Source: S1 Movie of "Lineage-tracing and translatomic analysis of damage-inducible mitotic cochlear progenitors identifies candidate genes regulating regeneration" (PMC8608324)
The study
The authors use diphtheria toxin (DT) to kill Lgr5-expressing supporting cells in the cochlea of newborn mice carrying the toxin receptor (Lgr5-DTR), then study how the tissue responds.

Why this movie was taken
Supporting cells of the neonatal cochlea show spontaneous calcium transients, and the authors wanted to examine this activity after ablation. Apical turns were dissected at postnatal day 7 (P7) from mice given DT at P1 and imaged live by confocal microscopy at the level of the hair cell nuclei. Left: control without the receptor (Atoh1-mCherry; Pax2-Cre; R26-GCaMP3). Right: same alleles plus Lgr5-DTR (damaged). Red: Atoh1-mCherry, hair cells. Green: GCaMP3, calcium sensor, brighter when calcium rises; the Lgr5-DTR allele also carries EGFP, so some green on the right may not be calcium. Labels: OHC, outer hair cells; IHC, inner hair cells; GER, greater epithelial ridge. One image per second; printed clock 0 to 300 s. Scale bar 50 µm.

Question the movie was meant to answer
What spontaneous calcium activity is seen in control and damaged cochleae, where, and do its frequency, area or intensity differ?

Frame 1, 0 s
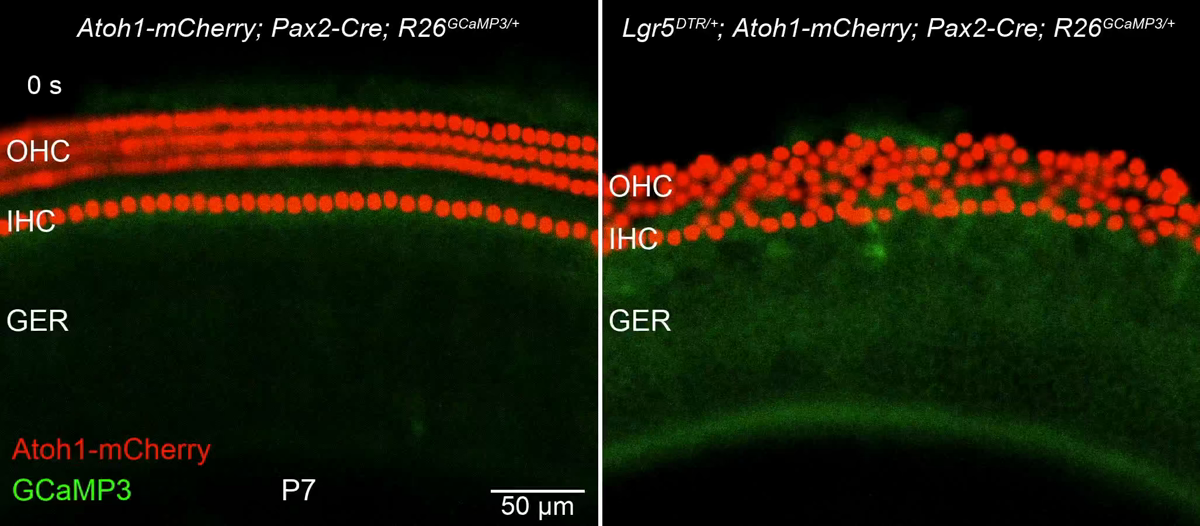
The cochlear sensory epithelium pairs mechanosensory hair cells with supporting cells that space them and, before hearing begins (around P12 in mice), help drive their activity. Work in other preparations shows that supporting cells of the GER release ATP, which acts on purinergic receptors, mainly P2RY1, to release stored calcium. ATP and gap junctions recruit neighbours, and the resulting chloride and potassium efflux depolarizes nearby IHCs, so the auditory nerve fires without sound. The experiment asks whether this signalling survives, or changes, after Lgr5-expressing supporting cells are killed.

In the control, Atoh1-mCherry marks three orderly OHC rows and one IHC row, separated by the pillar cell region. GCaMP3 is dim, with slight signal beside the IHCs, so most of the GER appears to be at resting calcium. Six days after DT, many hair cells remain, but the OHC rows are scrambled and the gap to the IHCs is narrowed or lost in places, consistent with loss of the pillar and Deiters' cells that hold them apart. The damaged GER glows more overall, but EGFP could contribute, so this does not establish higher calcium. A small bright patch just on the GER side of the IHCs may be a transient; only its change over time can tell.

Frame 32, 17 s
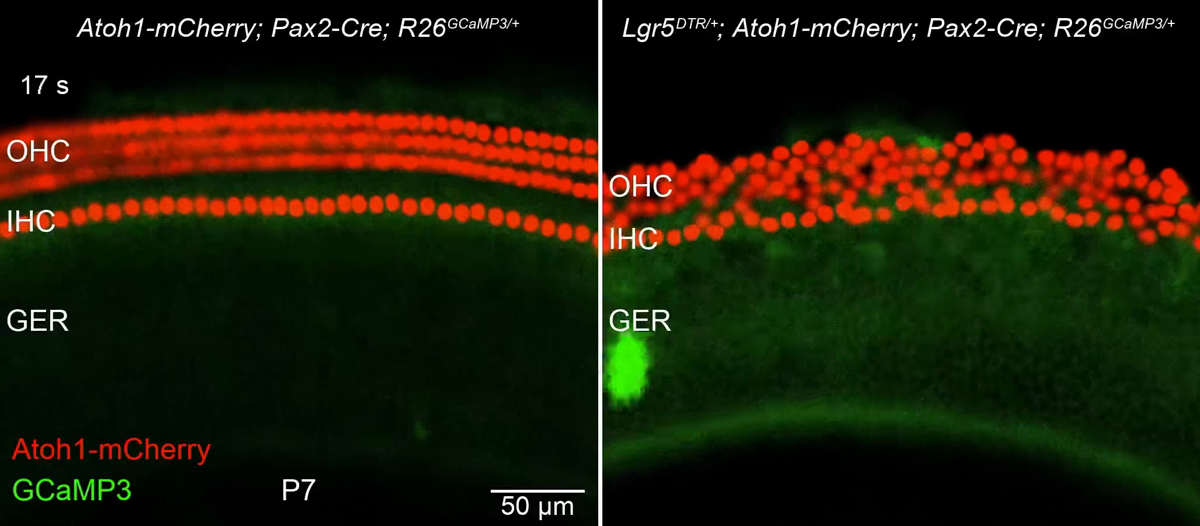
Supporting cells in both cochleae fire brief, local calcium transients, so spontaneous activity survives the ablation. In the control, a group of cells roughly 45 µm across lights up at 7 s beside and across several IHCs, absent one second before. By 8 s it has widened to about 68 µm along the row, with finger-like signal between the IHCs reaching the pillar region, and by 10 s it is gone. Spread followed by fast clearance fits calcium release and reuptake, probably ATP-triggered, in inner phalangeal and border cells and the adjoining GER. The IHCs may contribute, since overlap alone cannot separate them from the cells wrapping them.

In the damaged cochlea, the bright patch beside the IHCs has faded by 2-3 s, supporting a transient rather than fixed EGFP. From 9 to 11 s a separate group, about 30 µm across, fires in the GER roughly 10 µm short of the IHCs and clears. Small spots then appear from about 12 s at the lateral OHC edge and just medial to the IHCs. By 17 s a brighter cluster, about 25 by 45 µm and cut by the field edge, is active deep in the GER, well short of the IHCs. The diffuse GER glow persists between events, so it may be partly EGFP. These few events cannot yet establish a difference in frequency or size.

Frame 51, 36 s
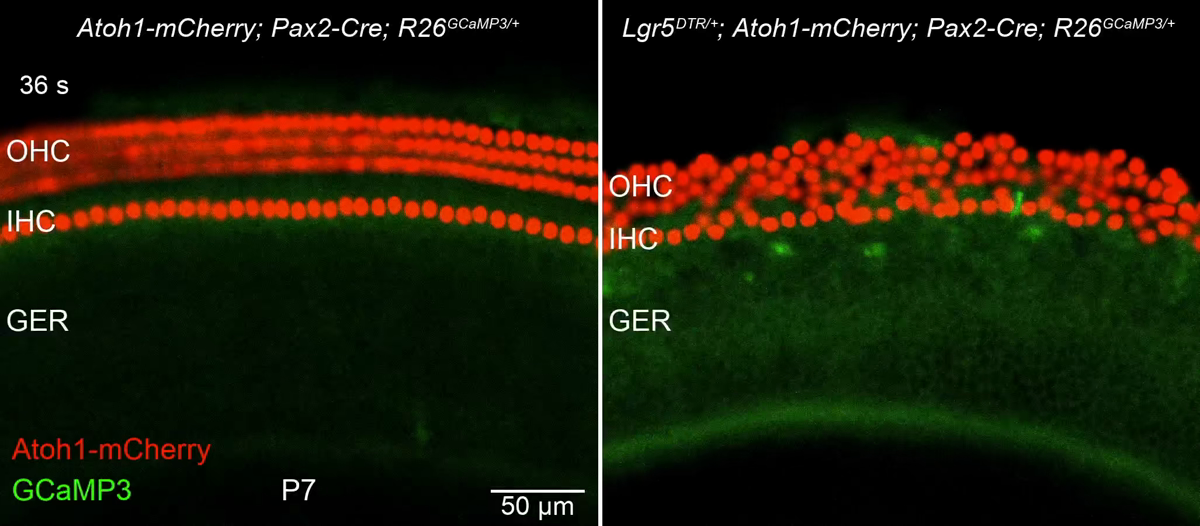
The deep GER cluster in the damaged cochlea completes its transient as a small wave: from 17 to 19 s it grows from about 25 by 45 to 32 by 60 µm, its core dims from 20 s, and it is back to baseline by 23 s. Growth followed by dimming fits a self-limited release, probably ATP recruiting neighbours while the first cells pump calcium back into stores. This cluster was therefore GCaMP3 activity, not fixed EGFP.

Activity then appears closer to the hair cells, without a visible wave linking the sites. Cells beside the IHCs light up from about 20 to 23 s; one small spot remains visible through 36 s, peaking near 28 s and then declining slowly, so its calcium is either cleared slowly or repeatedly renewed. Further spots join by 33–36 s, along with a thin streak crossing the IHC row, perhaps a supporting-cell process or nerve fibre. Their scattered, near-single-cell size could reflect weaker coupling after ablation, but that is a guess.

The control stays nearly silent, with only small flickers lateral to the OHCs.

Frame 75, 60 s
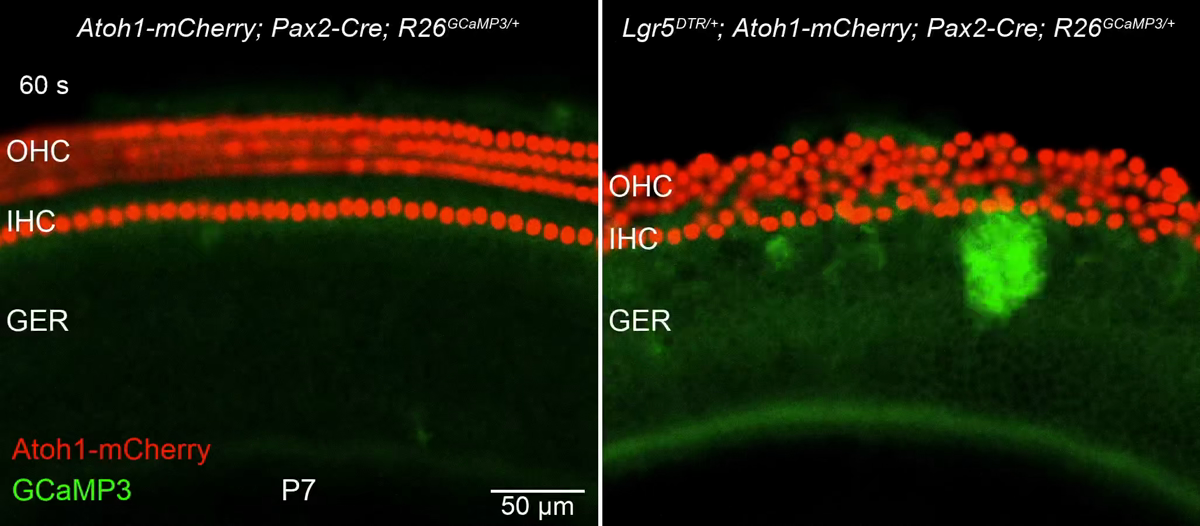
The damaged GER now fires large, coordinated transients. At 51 s two groups of cells, reaching about 28 by 50 and 38 by 53 µm and roughly 75 µm apart, light up deep in the GER. One fades by 55 s; the other shifts toward the IHCs while a patchy chain of cells beside the IHCs, strung along some 180 µm of the row, lights up between 53 and 57 s. That chain suggests a signal reaching many border or phalangeal cells at once or in quick succession, but no single front links it. At 58 s a small new group appears in the GER about 20 µm short of the IHCs, and by 60 s it has grown to about 45 by 60 µm and reached the row. Compact patches fit local ATP release with recruitment of neighbours; whether the sites trigger one another is unclear. This weakens my guess of poorer coupling after ablation.

The persistent spot near the IHCs fades by 42 s and returns at 46 s, favouring renewed release. The streak vanishes by 40 s as a similar one crosses the IHC row elsewhere, so these are brief signals.

The control shows only faint flickers near the IHCs and lateral to the OHCs. The damaged tissue looks more active here, but this is one pair over one minute.

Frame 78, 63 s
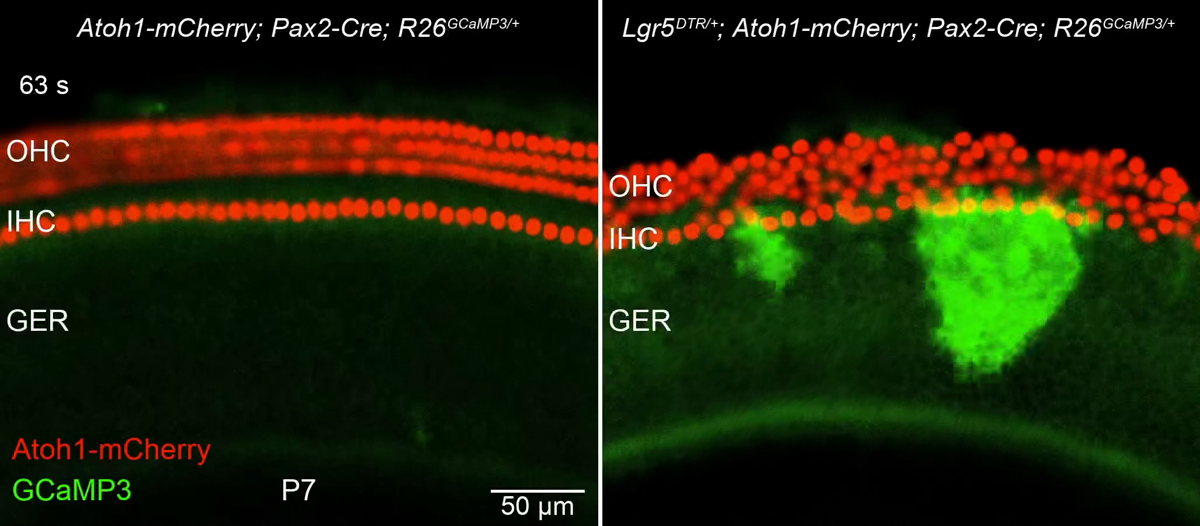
The damaged GER turns its local transient into a spreading calcium wave. From 60 to 63 s the active group grows from about 45 by 60 µm to 90 by 100 µm, its deep edge advancing into the GER at roughly 10 µm/s while the signal widens along the IHC row. The core stays bright as the front moves, so new cells are recruited before the first ones clear their calcium. That speed fits waves reported in other cochlear preparations, where ATP release through connexin hemichannels and IP3 passing through gap junctions carry the signal. Surviving cells can evidently recruit neighbours, further weakening the poorer-coupling guess, although extracellular ATP alone might suffice.

The signal now overlaps about eight IHCs but barely extends beyond them; these cells, or the supporting cells around them, could be responding. From 62 s, the recurrent spot near the IHCs expands into a second group, about 30 by 40 µm, separated by quiet tissue, so it probably arose independently.

The control shows only a faint flicker lateral to the OHCs.

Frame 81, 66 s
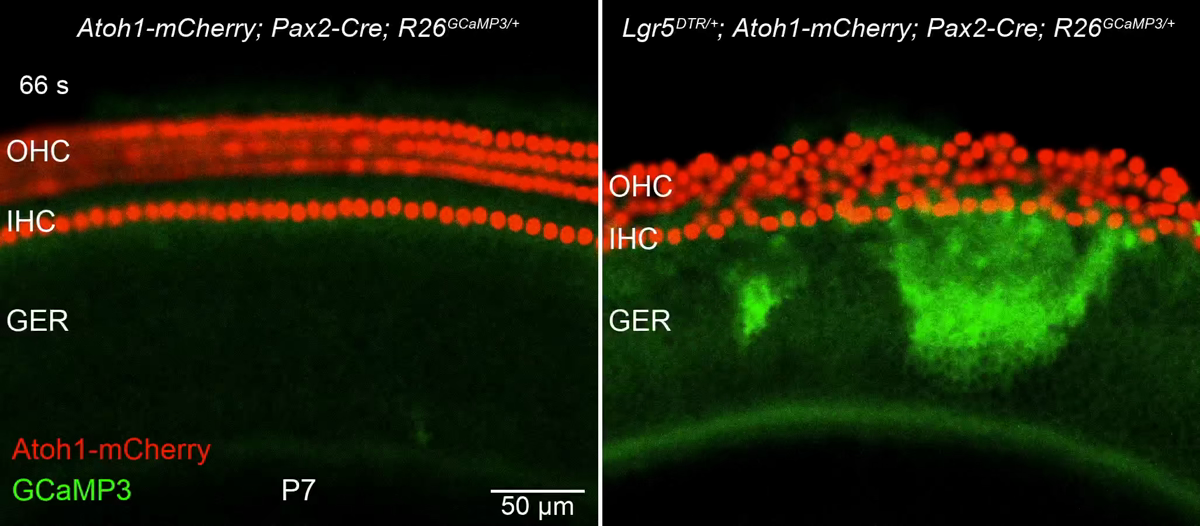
The calcium wave in the damaged GER changes from spread to recovery, and the cells recruited first recover first. From 64 to 66 s, cells on the IHC side dim while those deeper in the GER and along the flanks stay bright, leaving a U-shaped band of active cells. This order fits a passing wave in which each cell releases stored calcium and then clears it, probably by SERCA reuptake and export. A few cells in the cleared zone remain bright, so recovery varies from cell to cell.

The deep edge now advances only a few µm, while the wave widens along the IHC row from about 90 to 120 µm. Dilution or breakdown of ATP may be stalling the deep front. Signal over the central IHCs fades along with their neighbours, so its source remains unresolved.

The second group fades beside the IHCs as activity reappears roughly 30 µm deeper by 66 s, suggesting a smaller wave also travelling away from the hair cells. The control is quiet.

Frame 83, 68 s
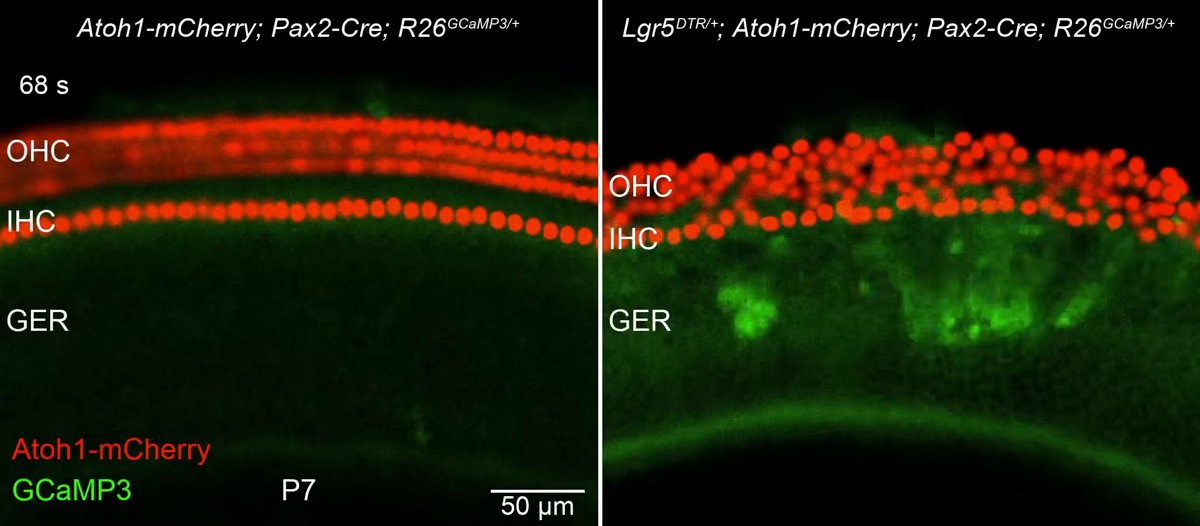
The large calcium wave in the damaged GER has stopped recruiting cells and is collapsing, as clearance outpaces release. Between 66 and 68 s most of the patch dims sharply. This leaves a broken band of active cells deep in the GER, a strip along one flank and a few bright single cells nearer the IHCs. The excess signal over the IHCs is gone too, so whatever cells produced it have recovered.

The faint deepest fringe, among the last cells recruited, fades before the band behind it, and the deep edge retreats about 20 µm. My rule that cells recruited first recover first therefore fails at the deep edge. Those cells probably received less ATP and made a smaller, shorter response.

The second group stays active while the large wave dies, supporting local control of each event. Its centre, having moved steadily away from the hair cells since 64 s, advances only about 5 µm more and the group holds at about 33 by 36 µm. It therefore looks like a smaller wave that is stalling, without the lateral spread of its neighbour.

The control shows only a faint flicker lateral to the OHCs.

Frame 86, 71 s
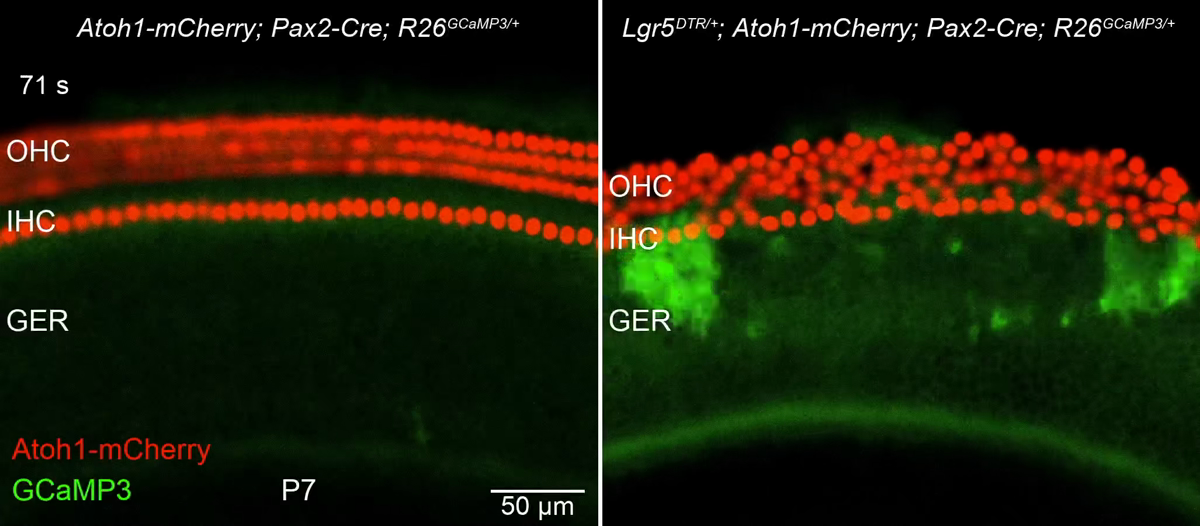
The damaged GER fires two new large transients within about a second of each other, while the earlier ones finish. By 69 s a group about 45 µm across lights up beside the IHCs at one flank of the collapsed wave. It grows to about 55 µm by 70 s, then dims by 71 s except along its deep edge and the side away from the old wave. A second group starts by 70 s at the other end and expands to about 55 by 65 µm by 71 s, reaching the IHCs.

The two groups treat recently active tissue differently. The first re-recruits cells beside the IHCs that had peaked at 65–66 s and dimmed by 68 s, so roughly a quarter to a third of its area fires twice within about 4 s. Those cells cannot have had a long refractory period. The second group stops almost exactly where the smaller wave had just been, with practically no overlap. Depleted stores or desensitized P2Y receptors could explain that border, but so could a coupling boundary. Leftover ATP might have triggered the new groups; no wave visibly connects them to the old ones.

The earlier groups have cleared except for a few single cells deep in the GER, so recovery remains uneven. The control is quiet.

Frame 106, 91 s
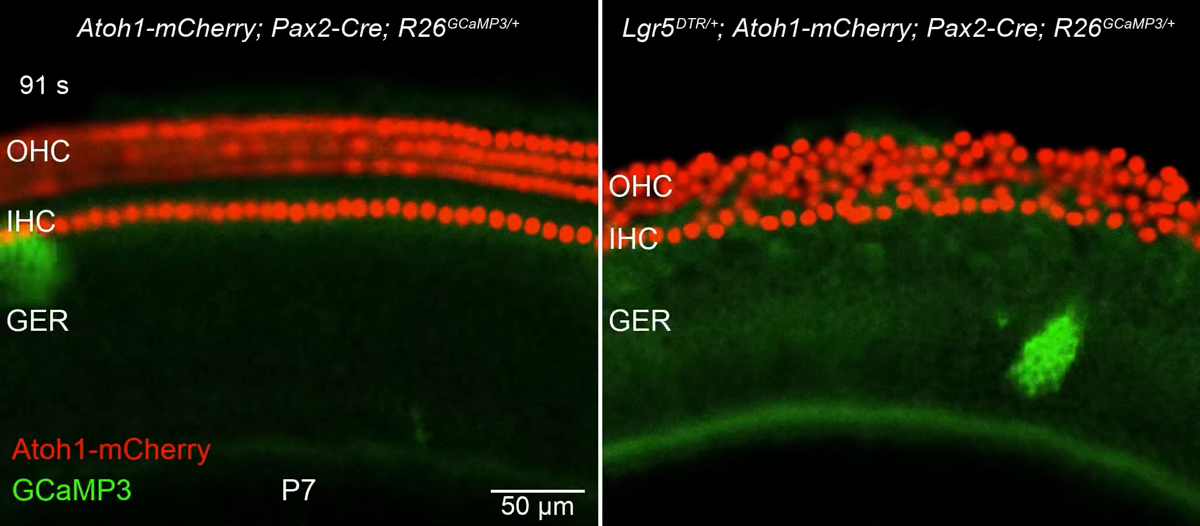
The damaged GER falls quiet after its burst, then fires again locally, while the control produces its first large transient since about 7 s. Both new groups from 71 s have cleared by 74 s, leaving a few weakly active cells near the IHCs that soon fade. No large group appears from then until 90 s, apart from brief flickers at the lateral OHC edge. The lull could reflect depleted stores or desensitized receptors, or simply chance.

Two single cells deep in the GER, lit since the large wave, keep their signal through 91 s, far longer than their neighbours. Probably their calcium stays high or is repeatedly renewed. At 90 s a compact group about 25 µm across fires roughly 20 µm deeper than one of them, and by 91 s it has grown to about 25 by 50 µm and taken in that cell, well short of the IHCs. Its start a short distance away argues against simple seeding by the long-lit cell. Over half of this group lies within the old wave's territory, so any refractory period there lasts under about 25 s.

In the control, cells beside the IHCs fire from 90 s over at least 38 by 46 µm, cut by the field edge. Intact tissue can therefore make sizeable events too, but fewer so far in this pair.

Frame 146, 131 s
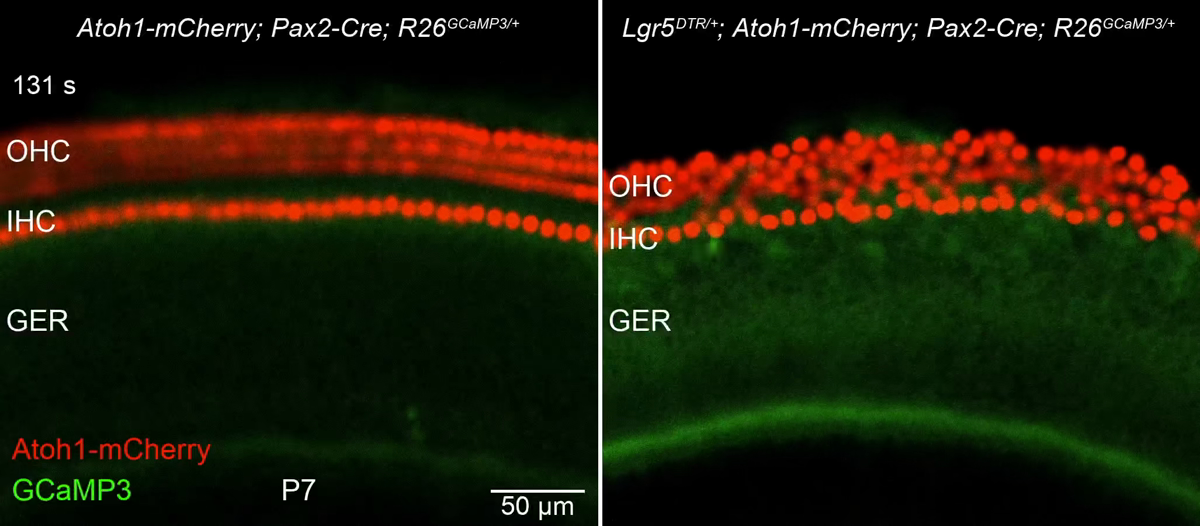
The damaged GER enters a second lull, clearing its deep group and showing only small events, while the control fires two further transients beside its IHCs. The deep group peaks near 92 s at about 47 by 60 µm and has mostly recovered by 96 s, but two cells about 8 µm apart within its territory stay bright and fade to near background together between 120 and 124 s. One of them was already lit before the group fired, since the large wave near 65 s. They therefore carry a reversible calcium signal, not fixed EGFP. Their near-simultaneous shutdown hints at shared control, perhaps gap-junction coupling or a common trigger. Slow clearance or renewed calcium entry could explain the prolonged signal; cell stress is another possibility.

Damaged cells beside the IHCs still fire weakly: a patch about 26 by 40 µm at the field edge at 98–101 s, single cells, a patch of 21 by 27 µm at 122–123 s and a spot at 131 s. None visibly grows into a wave, so local release probably stays below the level needed to recruit many neighbours.

The control group has cleared by 94 s. At 100–102 s a new patch about 30 µm wide fires across and beside its IHCs, and at 119 s another, about 37 µm across, sends signal between the IHCs toward the pillar region and is almost gone a second later. Intact inner supporting cells can thus be the more active ones for a while.

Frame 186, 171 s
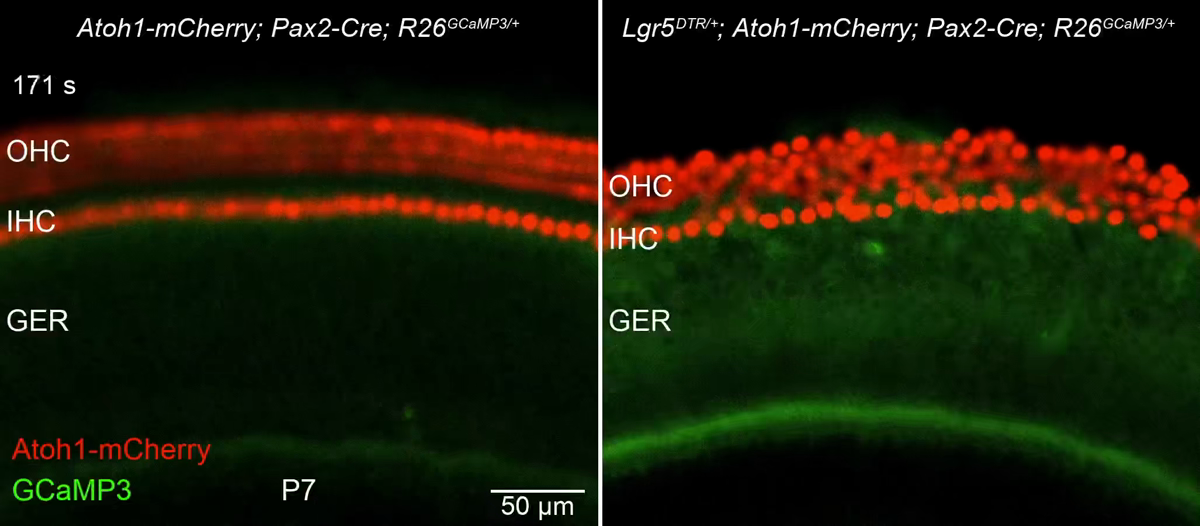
The damaged GER comes out of its lull with a burst of separate events and another large wave. At 135 s a group of about 28 by 37 µm fires deep in the GER and another beside the IHCs at the field edge; at 136 s two more deep groups, some 85 and 135 µm from the first along the GER, follow, and all fade within about 3 s. Near-simultaneous onset at separate sites suggests a shared trigger, or chance.

A cluster of about 20 µm beside the IHCs, active from 138 s, then becomes a wave: 40 by 65 µm by 141 s and about 60 by 75 µm by 143 s. At 144–145 s only a curved band of bright cells remains, moving along the row at roughly 10 µm/s with recovering cells behind it, and signal crosses the IHCs into the narrowed gap before the OHCs. Surviving supporting cells there can probably respond too. It has cleared by 147 s.

From 158 to 170 s local groups fire in quick succession: two at the deepest GER border (158 and 161 s), one of 29 by 36 µm beside the IHCs (159 s), two reaching about 35 by 60 µm in the mid-GER (160–163 and 164–168 s) and one deeper (168–170 s). Each grows briefly and then stops. One cell beside the IHCs, near a patch active at 151 s, stays bright through 171 s, another prolonged or renewed response.

The control shows one faint patch, about 20 µm across, in the GER beside the IHCs at 147 s, and flickers lateral to the OHCs.

